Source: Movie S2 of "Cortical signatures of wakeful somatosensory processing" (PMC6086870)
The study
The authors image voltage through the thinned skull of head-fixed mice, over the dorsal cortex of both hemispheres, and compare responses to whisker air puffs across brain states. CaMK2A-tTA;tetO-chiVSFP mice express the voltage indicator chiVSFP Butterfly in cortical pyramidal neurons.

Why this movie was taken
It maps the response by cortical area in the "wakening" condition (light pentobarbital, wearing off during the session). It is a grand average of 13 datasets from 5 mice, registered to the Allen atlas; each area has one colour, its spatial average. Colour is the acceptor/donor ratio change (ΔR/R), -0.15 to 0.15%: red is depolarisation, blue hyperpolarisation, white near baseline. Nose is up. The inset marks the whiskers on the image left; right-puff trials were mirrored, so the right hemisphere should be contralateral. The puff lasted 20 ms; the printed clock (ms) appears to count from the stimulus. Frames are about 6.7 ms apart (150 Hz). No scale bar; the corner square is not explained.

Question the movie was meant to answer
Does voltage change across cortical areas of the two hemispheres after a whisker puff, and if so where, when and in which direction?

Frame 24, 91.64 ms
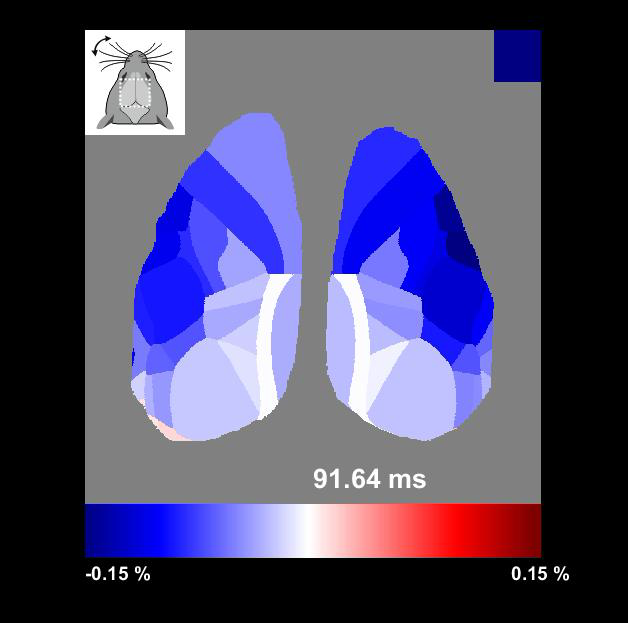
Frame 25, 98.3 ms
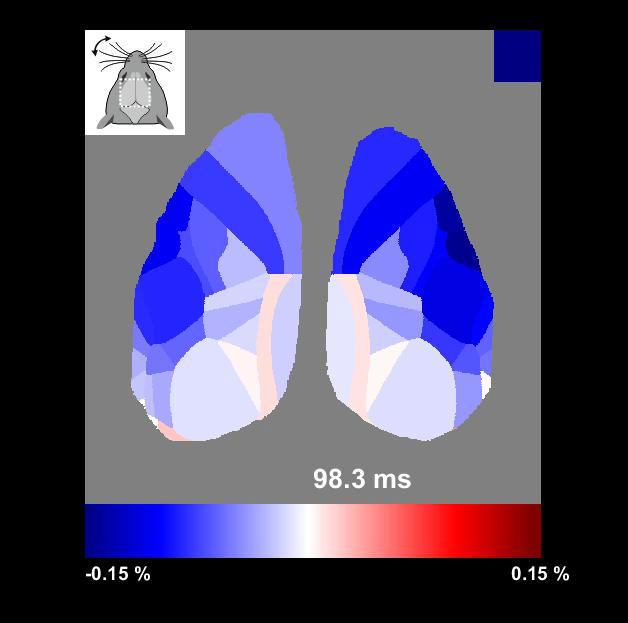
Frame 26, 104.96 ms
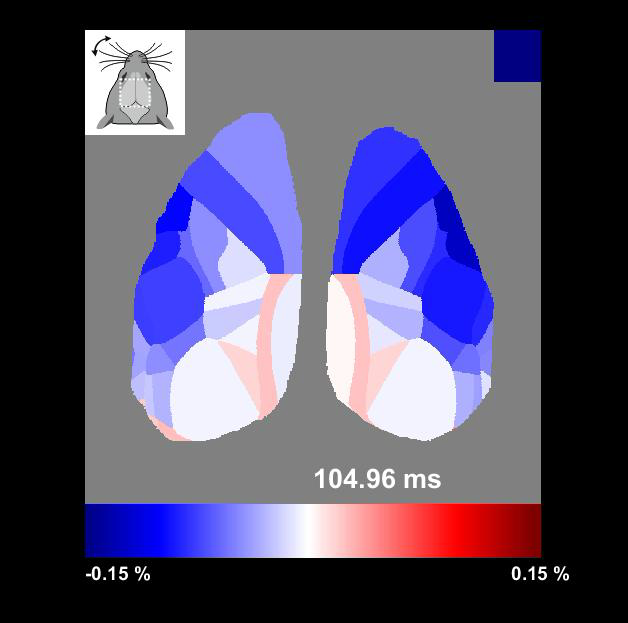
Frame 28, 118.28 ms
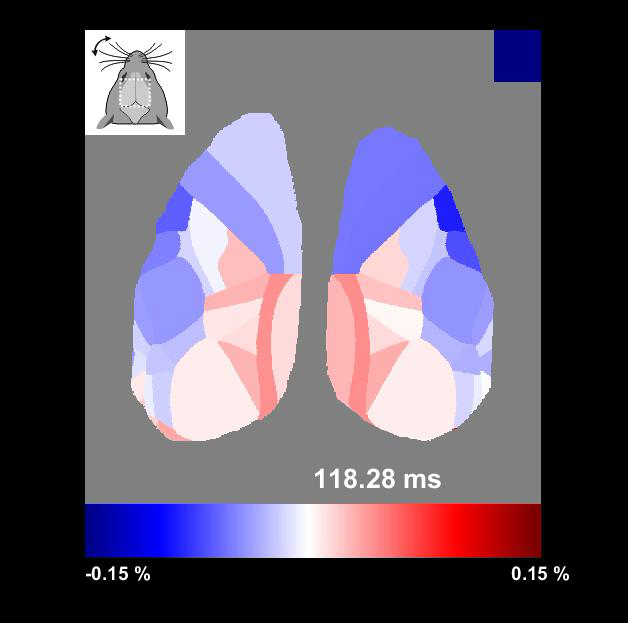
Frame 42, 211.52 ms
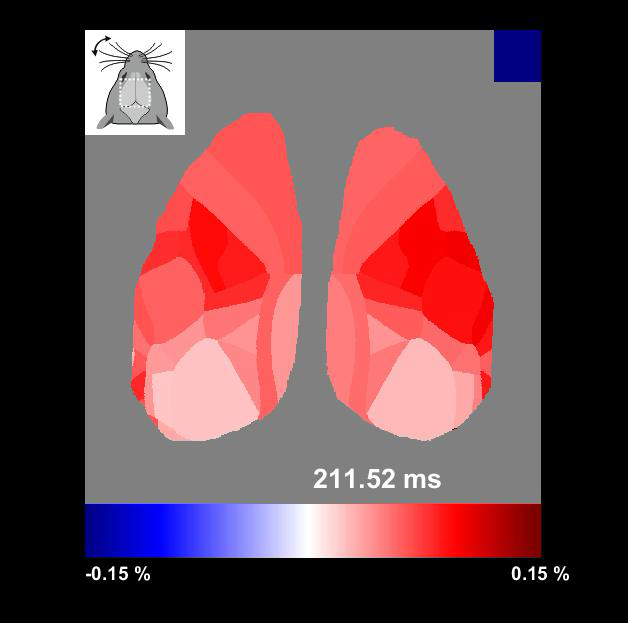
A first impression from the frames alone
The late depolarisation crosses the somatosensory map in medial-to-lateral order, like a slow bilateral wave. Seen: the retrosplenial strips turn positive first (about 98-105 ms). Hindlimb is positive at 118 ms while upper limb, barrel and face are still negative in graded order. At 138 ms hindlimb is strong, upper limb and contralateral barrel moderate, ipsilateral barrel near baseline and the foremost face zones still negative. By 205-225 ms the strongest signal lies in limb, face and contralateral barrel cortex while the midline has fallen from its peak. Both hemispheres show the order. Note 9 reported no visible travelling front during the earlier recovery, but across 98-225 ms both onset and maximum move laterally. Known: mouse cortex supports slow travelling waves, especially near anaesthesia. Inference: this may be a midline-originating wave released by the puff. Alternatively, inhibition of graded depth lifts at one rate, or brain displacement colours the midline.

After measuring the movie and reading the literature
Late whisker response appears medially first
In averaged recordings from sedated mice, the late voltage signal after a whisker puff appears first near the midline at the back of the cortex and last in the face areas at the side, in both hemispheres, and a similar early medial rise occurs in awake mice; whether it is a travelling wave or separate overlapping responses cannot be told from averages.

What cannot be tested comes first: these are grand averages, so single-trial propagation, separate colour channels and a voltage-insensitive control are out of reach.

A puff depolarises barrel cortex, then in sedated mice the dorsal cortex goes negative and rebounds. The question is whether the rebound crosses the somatosensory map from midline to face. In the wakening average the onset order is seen in 2 of 2 hemispheres: lateral retrosplenial 94 ms, hindlimb 111-115, upper limb 122-124, barrel 129-140, nose 138-149, mouth 158-165. With vessels, window edges and posterior cortex excluded, 7 of 7 areas keep the order contralaterally and 6 of 7 ipsilaterally, over a narrower spread.

Several measurements speak against a simple sweep. The area nearest the midline does not lead, medial motor cortex is late, and one of four pixel transects is flat across its medial part. Maxima jump rather than travel, and retrosplenial cortex has its larger peak last, near 300 ms.

Trough depth explains about half the variance in timing, but the deeper contralateral barrel field recovers before the shallower ipsilateral one. In awake mice, retrosplenial cortex rises to a peak near 100 ms without a trough, and the medial-minus-barrel contrast follows a similar time course (r=0.96; 0.83 ipsilaterally after exclusions). The 10 of 10 retrosplenial and medial visual areas agree between states, but only 23 of 34 areas overall, and 9 disagree in sign. The awake peak order is complete in only 1 of 2 hemispheres. I infer a medial late component overlapping a lateral trough. A wave fits equally well at 70-170 ms and worse at 70-225 ms.

Vessels and edges light up from about 85 ms. The medial contrast begins earlier and decays sooner, and the order survives their exclusion, so this is a contaminant rather than a sufficient cause; smooth motion is not excluded. Sedation fades within sessions, datasets differ in rebound timing, and two awake datasets look asleep, so averaging may create part of the gradient.

The paper plots the pattern in Figs 3B, 4B and S4 without describing the order, and shows no retrosplenial trace in Figs 5 or S5. The nearest opened work is PMC8055070, with a spontaneous medial source in anaesthetised mice. What remains new is the puff-evoked order in one average, with a partial awake repeat. The cause is untested.

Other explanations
1. Travelling wave from medial cortex (0.2). For: 7 of 7 areas ordered in each wakening hemisphere, survives vessel and edge exclusion on the contra side and 6 of 7 ipsi; ties with two patterns at 70-170 ms. Against: flat medial limb-row transect, RSPd not leading, no intermediate maxima, worse at 70-225 ms. Single-trial test unavailable.

2. Graded inhibition lifting at one rate (0.1 alone). For: rho -0.79 with depth; scale plus offset leaves only 1.9% at 70-170 ms. Against: scale alone leaves 15-21%, contra/ipsi barrel reversed, medial rise without a trough awake.

3. Displacement or vascular signal as main cause (0.15). For: vessel and edge pattern develops from about 85 ms, absent at 38-45 ms; posterior-medial rise larger; mirroring right-puff trials builds in some symmetry. Against: the order persists after excluding vessels, edges and posterior part; the contrast is already rising at 65-78 ms, before the vein signal; vein signal plateaus while the contrast decays; at the vein it is less than half as large awake. The posterior rise falls in the last edge bin. Smooth whole-field motion is not excluded.

4. Mixing of trials or datasets with different timing (0.1 alone; likely contributor). For: contra trough runs from about -0.28% to about 0 across trial bins (Fig S5), and barrel rebound timing differs widely among datasets (Fig S3). Not testable by area.

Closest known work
NEAREST OPENED: PMC8055070 (passages opened). GEVI delta waves in anaesthetised mice; second mode is a source localised medially halfway along the rostro-caudal axis; first mode is anterior-posterior with a smaller medial-lateral part and hemispheric symmetry. Same: voltage imaging, bilateral, a medial source. Differs: spontaneous. Left as new: only the puff-evoked timing order, and a similar medial rise in awake averages.

PMC6086870 (source, opened): same data and maps; order not described.
PMC5401891 (passages opened): GEVI slow-wave motifs as barbiturate sedation lightens; somatosensory to retrosplenial, i.e. opposite direction; spontaneous.
PMC9376099 (passages opened; abstract): flash-evoked feedforward and 3-6 Hz feedback waves from association cortex in awake mice; other modality and direction.
PMC6814845 (passages opened): limb-evoked dye response spreading outward from primary cortex; early component.
PMC10328504 and PMC11116703: search abstracts only (off period then rebound; retrosplenial cortex under anaesthesia). PMC3928052 could not be opened.

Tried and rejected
Single scaled waveform: rejected (15-21% residual). Depth alone: rejected. Atlas-averaging artefact: the gradient is in S1 pixels, although one of four transects is flat medially. Vessel or edge artefact as sole source of the order: not supported after exclusion, though edges widened the spread. Wakening-only release: not supported by the awake medial rise. A clear displacement dipole at the vein was not found; both flanks are positive. Whole-field smooth motion, trial mixing, and true propagation remain undecided. Awake contra order failed. The awake/wakening equality of size in my first draft is narrowed: 0.070% vs 0.096% after exclusion.

